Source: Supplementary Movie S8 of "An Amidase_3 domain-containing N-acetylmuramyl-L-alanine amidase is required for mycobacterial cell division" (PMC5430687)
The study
The authors delete the gene ami1 (MSMEG_6281) in the rod-shaped bacterium Mycobacterium smegmatis and examine growth, cell shape and division. Ami1 is an N-acetylmuramyl-L-alanine amidase, an enzyme that cuts the bond between the glycan strand and the stem peptide in peptidoglycan, a cell wall polymer.

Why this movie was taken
It is part of a set of single-cell time-lapses made to look closely at cell separation in the mutant. Only Δami1 cells are shown, with no wild type in this file. Cells grow in a microfluidic device with flowing Middlebrook 7H9 medium, imaged through a 100x objective. It is a single greyscale transmitted-light view (exact contrast mode not stated) in which cells look dark; no fluorescent marker or dye is shown. The printed clock runs from 00:00 to 20:50, read as hours:minutes, about 10 min per frame. The red scale bar is unlabelled; it is 5 µm in the related figure, so probably 5 µm here.

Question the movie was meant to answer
How do cells without Ami1 grow and divide over time, and what, if anything, is unusual where and when daughter cells separate?

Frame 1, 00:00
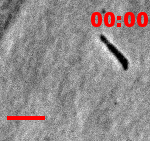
A single Δami1 *Mycobacterium smegmatis* founds the lineage, a rod held in shape by a layered wall of peptidoglycan, arabinogalactan and mycolic acids. From other work, mycobacteria insert new wall near their poles, usually faster at the old pole, rather than along their sides. To divide, they build a septum across the rod. Peptidoglycan hydrolases and mechanical stress then break the wall joining the daughters, often as an abrupt snap that leaves them in a V. Ami1 normally cuts stem peptides from glycan strands; without it, the cell must rely on other hydrolases such as RipA, so the movie tests whether growth continues while separation is slow, incomplete or misplaced.

For now the cell is a lone, intact rod, about 5.7 µm long if the bar is 5 µm, within the usual range for this species. It is not an even cylinder: one pole is slender, with a slight narrowing behind it, while the body widens toward the other pole and bends just before it. The bend might be left from an earlier separation, and the narrowing might be a wall scar or a future division site, but neither can be settled without a septum or membrane label. One frame cannot show growth or assign pole age.

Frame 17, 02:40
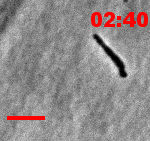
The Δami1 cell is elongating steadily without dividing, so wall synthesis continues without Ami1. The rod has gone from about 5.7 to 7 µm, assuming a 5 µm bar. That 20–25% gain is slow for *M. smegmatis*, whose generation time in rich medium is about three hours [PMC3438161], but adaptation to the device could explain the lag. The absolute rate is also uncertain: a companion recording of this same lineage is stamped 15 min per image rather than 10, which would make growth slower still.

The segment beyond the bend has lengthened from roughly 1 to 1.7 µm, while the rest of the rod gained less. This fits polar insertion favouring the bent end, which is therefore probably the old pole, though the bend is only a rough landmark. By about 02:10 this end carries a small knob with a slight waist behind it, still present at 02:40. The waist could be an off-centre septum beginning to constrict, or uneven wall growth at the tip; no separation is visible. The narrowing noted earlier behind the slender pole did not deepen, which weakens its reading as a division site.

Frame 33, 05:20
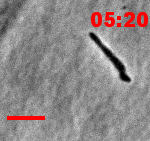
The Δami1 cell keeps adding wall but still has not split after more than five hours, although *M. smegmatis* in rich medium usually divides about every three. Assuming a 5 µm bar, it lengthens from about 7 to 8.3 µm, close to the earlier pace, so growth has not recovered from a simple lag. The small end segment extends from roughly 1.1 to 1.6 µm, and the longer body also gains, so neither compartment is inert.

The waist behind that end persists and sharpens, while the segment beyond it swells to one side and tapers into an off-axis tip. This strengthens the idea of an off-centre septum whose wall has not been cut, probably with new wall being inserted unevenly beyond it. A misshapen growing pole without a septum remains possible. A pinch near mid-cell at 04:30 is fainter by 04:50 and barely detectable at 05:20, so it is not yet evidence of a second division site; focus could explain it.

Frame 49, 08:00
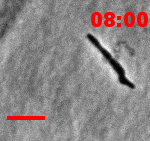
The Δami1 cell is probably shedding envelope material at its middle, where a division site is forming. From 05:50 a faint thread with a swollen tip pushes out of the flank at a shallow mid-cell constriction, its tip about 2.5 µm away by 06:40 (5 µm bar assumed). It then lengthens and curls while its base stays at the constriction. Debris caught from the flow would not be expected to grow out of that spot, and in a companion recording of these cells a stain that later brightens cross-bands in the rods also labels the thread strongly, so wall or membrane material is likely. The cell stays dark and keeps growing, so it has not lysed.

The constriction recurs from about 06:00 and persists to 08:00. That revises the earlier doubt about a second site: a septum is probably forming here before any end compartment is released.

The rod lengthens from about 8.3 to 9.3 µm, mostly after 06:40. The end segment grows from roughly 1.6 to 2.1 µm as a narrower, off-axis tip, while its swelling stays as a shoulder beside the waist. This fits new wall at the tip and older misshapen wall left behind. The waist holds without clearly tightening, so an uncut septum there remains only probable.

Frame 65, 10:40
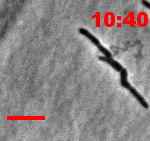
The Δami1 cell is now dividing, but its daughters stay attached while their new ends begin to grow. The mid-cell constriction becomes a sharp cleft by about 09:20, supporting a septum there. The two halves then slide out of line, and a thin arm, about 1.2 µm long by 10:40, extends from the joint beside the sister. This is probably the new pole of one daughter: with septal wall still holding the pair together, polar synthesis pushes sideways. True branching from the side wall would look similar.

Growth has quickened, mostly beyond the bend: that tip roughly doubles to 4.3 µm, and the chain reaches about 13 µm from 9.3 µm (5 µm bar assumed).

The old waist near the bend smooths out without splitting, so it was more likely a misshapen growing pole than an uncut septum. A different notch, faint at 09:50, sharpens into a kinked joint by 10:40. It is probably another septum starting to yield, leaving a short middle compartment before the first pair has visibly separated.

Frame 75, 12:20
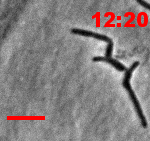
The Δami1 cells keep forming new poles without releasing their sisters, turning the lineage into a branched chain. A second thin arm emerges at the kinked joint from about 11:10 and reaches roughly 1.6 µm by 12:20 (5 µm bar assumed), while the first lengthens from 1.2 to about 1.9 µm. Because both arise at division joints, this strengthens the case for displaced new poles: each daughter probably has its own cytoplasm but is held against its sister's flank, so growth escapes sideways. True side branching without a septum there remains possible. Wild-type cells in a companion recording from the same study also grow staggered poles at joined ends, so staggering alone is not a sign of Ami1 loss.

Between 11:30 and 11:40, within one frame interval, the daughter with the slender pole folds to nearly a right angle, at a shallow notch about 2 µm from the old mid-cell joint. Such speed suggests sudden mechanical yielding at another septum, like the usual mycobacterial V-snap, though flow could have bent a weak stretch. The halves remain attached. The tip beyond the bend also extends from 4.3 to 5.9 µm, so stalled release does not stop wall synthesis.

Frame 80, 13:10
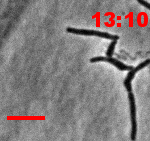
The Δami1 cells probably turn a third division joint into a growth site without releasing the daughters. At the fold formed by 11:40, the slender-pole daughter's inner end begins to project past its sister from about 12:40, making a 0.3–0.4 µm knob by 13:10 (5 µm bar assumed), with a thin pale cleft beneath it. This favours a septum that yielded on one side over a rod bent by flow, with a displaced new pole now emerging.

The earlier arms also grow: the first reaches about 2.3 µm, while the second extends from 1.6 to beyond the field. The middle compartment pushes out a narrower end toward the second joint, consistent with both sisters building poles there while still touching.

Between 12:40 and 12:50 the long terminal stretch swings abruptly, then keeps lengthening to about 7.3 µm. A faint pale line about 1 µm past the bend by 13:10 might mark another septum yielding, but flow could also explain the swing.

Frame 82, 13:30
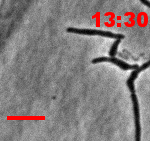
The new poles at the stalled joints keep growing past their sisters, so the Δami1 daughters are not yet separating and are probably still held by leftover wall. At the fold, the slender-pole daughter's knob lengthens from about 0.4 to 0.7 µm (5 µm bar assumed), and a pale cleft remains between it and the short sister below. This supports a displaced pole beside a partly yielded septum. The whole daughter grows from roughly 6.9 to 7.6 µm. Its outer tip also moves farther from the fold, so that pole is probably adding wall too.

At the second joint, the middle compartment's narrow end now has a blunt tip protruding beside the base of the second arm, with a notch between them. That favours two separate poles growing past each other over true branching of one cell. The first arm gains only about 0.2–0.3 µm.

The terminal stretch leaves the field by 13:20, so its growth can no longer be measured. The narrowing just past its bend persists but does not open.

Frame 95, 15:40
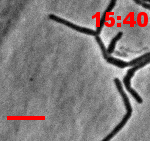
The Δami1 cells are finally releasing some daughters, so separation can finish, probably through other hydrolases or mechanical stress. At the first joint, the short sister's end draws away from the middle compartment between 13:30 and 14:20, leaving only a thin, pale strand that still joins them at 15:40; most of that septal wall has probably gone and a last tether remains.

Just past the bend, the suspected fourth septum yields by 13:40. Both new poles slide past each other, still crossed at 15:10, and a gap appears by 15:20. This makes septal yielding, rather than flow alone, the likelier cause of the 12:40 swing.

At the fold, the slender-pole daughter grows to about 10 µm (5 µm bar assumed), then between 15:00 and 15:10 breaks from its short sister and folds into a V near its middle. The freed terminal cell bends sharply by 15:20. Both folds probably mark another round of septa snapping before the halves part.

At the second joint, the middle compartment's pole extends alongside its sister, supporting two separate cells over true branching. Between 15:30 and 15:40 its opposite arm swings abruptly toward the V; another septum could have yielded, or flow could have bent it.

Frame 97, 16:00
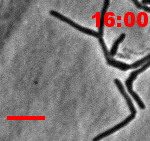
The Δami1 lineage is now working through its backlog of incomplete divisions. At the second joint, the middle compartment's pole and its sister's arm lie pressed together until 15:50, then a continuous pale gap opens between them by 16:00. The last wall holding the pair has probably been cut or torn, which confirms two cells rather than a branched one.

The two newer folds tighten as the limbs keep growing. The freed terminal cell sharpens from a curved bend of about 115° to a corner near 95°, mostly by 15:50. The slender-pole daughter's V closes from about 100° to 75°, mainly after 15:50. This fits septa broken on one side and hinging on the other, though pushing or flow could contribute.

The first joint lags: the short sister still seems tethered there by a faint link. Release therefore does not follow the order of division, suggesting that it depends on local cutting and stress at each septum.

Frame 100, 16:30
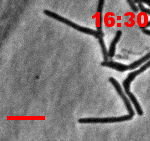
The Δami1 cells are turning the newest snapped joints into growth sites, repeating the earlier cycle. Where the middle compartment's body meets the arm that swung before 15:40, the smooth corner gains a blunt knob by 16:20, about 0.4 µm past the arm at 16:30 (5 µm bar assumed). This favours a septum yielding during that swing over flow simply bending one cell. A smaller bump at the slender-pole daughter's fold may be another displaced pole, though an adjoining arm touches it and blurs the outline.

The freed terminal cell folds from about 95° to 75° by 16:10, then more slowly to 65°, still continuous at its corner. The fast step suggests further tearing around a remaining hinge of wall, with growth or flow perhaps adding the rest. Its outer limb extends from about 6.5 to 7 µm between 16:10 and 16:30, so wall synthesis continues.

The short sister lengthens slightly but keeps its faint link at the first joint, so that release remains incomplete.

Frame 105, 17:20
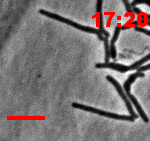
The Δami1 cells are now growing separate poles at most of their snapped joints, which confirms that the recent folds are divisions rather than bent single cells. At the slender-pole daughter's fold, the uncertain bump resolves by about 17:00 into two short ends crossing each other. The freed terminal cell's smooth corner likewise becomes two offset tips by 17:20, as its angle closes from about 65° to 45°. Probably a remnant of uncut wall still hinges each pair while both new poles push past it.

The middle compartment's knob extends from about 0.4 to 1.1 µm, and the terminal cell's outer limb from 7 to 8.2 µm (5 µm bar assumed), so wall synthesis remains active at new poles and in older limbs.

Another septum apparently yields between 17:00 and 17:10 in the bent sister beyond the second joint. Its smooth arm breaks into two offset pieces, with a blunt pole projecting by 17:20 while they still touch.

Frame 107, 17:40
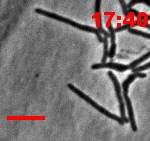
New poles keep extending where Δami1 sisters still touch, so growth continues at joints that have not let go. The bent sister's projecting pole grows from about 0.8 to 1.3 µm and the middle compartment's knob from 1.1 to 1.5 µm (5 µm bar assumed).

The short sister's outer end slips past a neighbouring rod. That rod had reached it from outside and pressed against its free pole at 17:10–17:20, so the corner they formed was a contact between two cells rather than a septum. By 17:30 the contact has given way and the short sister stands straighter, its tip running past the rod, partly under the clock. Jostling of this kind can look like a snap in a crowded group. The faint link at its other end persists, so it is still tethered at the first joint.

Mostly after 17:30, the terminal pair swings by about 20° with the adjoining limb of the bent sister, while its own angle closes only slightly, from about 45° to 40°. This looks like touching cells moving together, perhaps through growth pressure or flow, rather than renewed tearing at the corner, where both offset tips remain joined.

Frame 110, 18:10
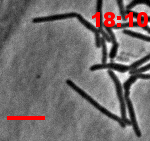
The slender-pole daughter's long outer half probably undergoes its next division snap. Between 17:50 and 18:00 it goes from nearly straight to about 140°, with the corner off-centre, roughly 5.5 µm from its outer tip (5 µm bar assumed), then holds this shape to 18:10. A bend this abrupt, with both limbs still joined, fits a septum yielding on one side. No displaced poles show yet, so flow bending a weak stretch remains possible.

At this half's older joint, the two crossing poles keep lengthening past each other, one projecting from about 1.2 to 1.9 µm. A new round of division is therefore starting before that pair is free.

The bent sister's projecting pole grows out of the field, and one new terminal-cell pole extends until it touches the neighbouring limb. The short sister's kink tightens, mostly by 17:50, either from another yielding septum or from crowding. Its faint link at the first joint still holds.

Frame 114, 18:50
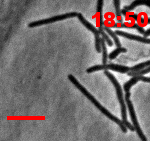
The Δami1 short sister has probably divided at its kink, because a new pole now grows there; this favours a yielded septum over crowding. A knob on its thicker inner part grows from about 0.2 to 0.8 µm (5 µm bar assumed) beside the thinner outer part, which still touches it and is probably its own daughter. Mostly between 18:20 and 18:40, the inner part swings by about 20–30° with its opposite end nearly stationary, probably levered by its sister. The faint link at that end is barely detectable by 18:50, so the oldest tether may finally be failing, though a weak connection could persist.

At the slender-pole daughter's outer fold, the angle closes from about 135° to 120° and a small step appears at the corner. That supports a one-sided septal break over flow bending, with new poles starting to offset. Its outer limb grows from 5.5 to about 6.2 µm. Poles at the older joints also lengthen, including the terminal pair's crossing tips, so wall synthesis still outpaces release.

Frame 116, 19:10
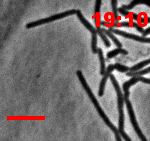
The Δami1 group releases stored mechanical stress in one step, probably as a septum, tether or contact gives way. Little moves until 19:00. By 19:10 the middle compartment's new arm, grown from the knob at its earlier break, has folded from nearly in line with the cell body to about 90°, and the terminal pair has rotated by about 15° with its own angle nearly unchanged.

In the same step, the rod beside the slender-pole daughter's crossing tips slides lengthwise by more than 1 µm (5 µm bar assumed). This rod is the first arm, which swung away and became a separate cell; it is still only about 3.5 µm long. Its upper end, now exposed, touches one of the crossing tips, while its lower end lies against the folded arm. The sliding rod may have levered the arm over, or the arm's fold may have let it slip; flow could contribute.

The link to the short sister is undetectable from 19:00, so its oldest tether has probably parted, though its other end still touches its own daughter. The slender-pole daughter's outer fold closes from about 120° to 110° as its outer limb lengthens slightly, so growth continues.

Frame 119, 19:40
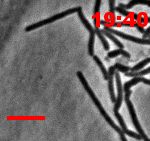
Another Δami1 septum probably snaps while older joints keep hinging. Between 19:10 and 19:20 the inner cell of the terminal pair goes from gently curved to a kink of about 135°, which then holds. This abrupt step fits a one-sided break, and a companion recording of these cells shows a stained cross-band at this spot before it bends, so buckling of a septum-free stretch is unlikely. No displaced pole shows yet, and squeezing among neighbours could have helped to trigger the break.

At the first joint, the folded arm swings about 25–30° further, mostly by 19:30, until its tip meets the neighbouring limb. The rod beside the slender-pole daughter's crossing tip pivots about 20° to sit nearly end to end with it. Stored stress seems to be still dissipating by rotation at hinges and contacts, with flow perhaps helping.

The slender-pole daughter's outer fold closes from about 110° to 95° while its outer limb grows from roughly 6.7 to 7.4 µm (5 µm bar assumed), so synthesis continues. The short sister shows no renewed link. A faint grey spot near its freed end takes up the same stain strongly in the companion recording, so it is probably wall or membrane left from the tether.

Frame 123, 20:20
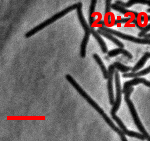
The Δami1 cells keep growing and hinging at partly broken joints. At the slender-pole daughter's outer fold, the angle closes from about 95° to 80° while the outer limb lengthens from roughly 7.5 to 8.1 µm (5 µm bar assumed), so wall synthesis continues while the sisters stay attached. Their inner crossing tip swings away from the rod it nearly met, opening a gap of over 1 µm with no visible tether. That earlier meeting was therefore probably contact rather than a shared septum.

Around 19:50–20:10 the terminal cell's outer limb straightens and swings by about 8–10°, perhaps relaxing stored bending, though flow could do the same. The inner cell's kink sharpens slightly without displaced poles, so its two halves probably still share most of their wall.

In the neighbouring limb, a lumpy corner thickens into what look like two short, offset ends, probably new poles growing past each other at another snapped septum; a stained cross-band lies at this corner in the companion recording. The short sister stays free of its old tether, and the grey spot persists.

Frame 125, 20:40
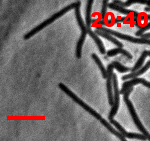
The Δami1 group shifts together while its stalled joints keep building poles. Most of the movement falls after 20:30: the terminal cell's outer limb swings about 6–7° almost as a straight rod, and the slender-pole daughter's crossing cells shift outward by roughly 0.5 µm (5 µm bar assumed). This could be another tether giving way outside the field, growth pressure from the crowd, or flow.

A small step in the terminal cell's outer limb, about 7 µm from its free tip, becomes crisper but does not bend. It is probably the next septum, still able to carry load: a stained cross-band crosses this limb at about the same place in the companion recording.

At the lumpy corner, one short end projects slightly farther, supporting displaced poles. The inner terminal cell's kink tightens a little and looks squarer, as expected of a partly broken septum.

The slender-pole daughter's outer fold closes from about 80° to 75° as its limb gains about 0.3 µm, so wall synthesis continues while release lags.

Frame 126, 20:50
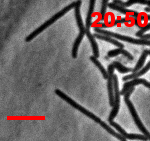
The Δami1 group is still relaxing through hinges rather than coming apart at its joints. The slender-pole daughter's outer fold closes from about 75° to 65°, and below it the crossing cells swing together, one by roughly 13°. That cell's tip crosses the gap and meets the rod's end again, which favours repeated chance contact over a shared septum. Beside them, the arm touching the short sister peels away from a longer limb, leaving two distinct blunt ends; a tether or simple adhesion may have yielded.

The terminal cell's outer limb swings another 5–6° without measurable lengthening, and its suspected septum, still about 7 µm from the tip (5 µm bar assumed), does not fold. Flow or crowd pressure could drive these movements.

Over the whole movie, Δami1 cells keep growing and most joints yield, but daughters often stay hinged or tethered while displaced poles extend. This fits a slow final wall cut rather than a block to division. It does not show that Ami1 loss causes the delay: in the study's wild-type recording, sisters also stay in contact for hours while their poles grow past each other.

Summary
*M. smegmatis* grows mainly by adding wall near its poles, then separates daughters by cutting septal wall until stress snaps the joint. Without Ami1, the founder keeps elongating, slowly at first: about 5.7 to 9.3 µm by 08:00 (5 µm bar assumed), without dividing. From 05:50 it sheds a thread from a mid-cell constriction, the future first joint. Growth then quickens, and a cleft opens there by 09:20. Instead of parting, the daughters stay attached and thin arms grow from their joints at 10:40–12:20, giving a branched look. More joints fold abruptly from 11:40. The first joint thins to a pale strand by about 14:20, which is lost only around 19:00. From 15:10 some sisters part, showing that the arms there are poles of separate cells rather than true branches. Other pairs hinge, cross tips and start further divisions before release. By 20:50 a crowded, partly linked network has formed. Other cells enter the field, so not every late rod can be assigned to this founder. Final release lags behind wall synthesis and septal yielding, probably awaiting other hydrolases or mechanical stress.

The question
The movie answers partly. Δami1 cells grow and divide repeatedly. Their sisters often remain joined while new poles grow past each other, best seen at 10:40–13:30 and 17:20–18:50. Separation can still finish, as at 15:10 (the fold), 15:20 (past the bend), 16:00 (second joint) and about 19:00 (first joint). Whether this is unusual is less clear. In the study's wild-type recording, sisters also fold, stagger and stay in contact for at least five hours while their poles extend. The long tether and the shed thread are therefore better candidates for a mutant trait than the branched look, but neither has been counted across cells. In other work, *M. smegmatis* normally snaps in about 10 ms and stays hinged, and adhesion or confinement can keep sisters aligned [PMC4999543]. A review reports abnormal division in only about 20% of *M. smegmatis* Δami1 cells, unconfirmed in one independent study [PMC7694207]. Timing is also uncertain: a companion recording of these same images is stamped 15 min per frame, so durations here may be 1.5 times longer. This file has no septum label, but that companion shows stained cross-bands at several late kinks, supporting their reading as septa.

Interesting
1. Release does not follow division order. The joint past the bend goes from yielding to parting in about 1.7 h (13:40–15:20), while the first joint, cleft by 09:20, keeps a strand until about 19:00. Local stress, hydrolase supply or envelope adhesion may decide; moderate confidence. Test with a membrane dye, tagged RipA and controlled flow.

2. Compartments bounded by two division joints seem to grow less. The short sister goes from about 2 to 3.3 µm between 12:20 and 16:30, and the freed first arm stays at 3.3–3.5 µm from 15:40 to 20:50, while the slender-pole daughter reaches about 10 µm by 15:00. Lacking an old pole may slow growth; moderate confidence, given few cells and crowding. Test by tracking pole age with fluorescent D-amino acids and tagged Wag31.

3. Growth accelerates after about eight hours as the misshapen bent end produces a slender tip. A new growth zone may have replaced a faulty one, or the cell simply adapted to the device; low confidence. Test with pulse-labelled wall in many mutant, wild-type and complemented founders.

4. The thread leaves the mid-cell constriction more than three hours before the cleft opens, and in the companion recording it stains as strongly as the cross-bands or more. Poorly trimmed septal wall or membrane may be extruded there; moderate confidence. Test by labelling peptidoglycan and membrane separately and counting threads in wild type and mutant.

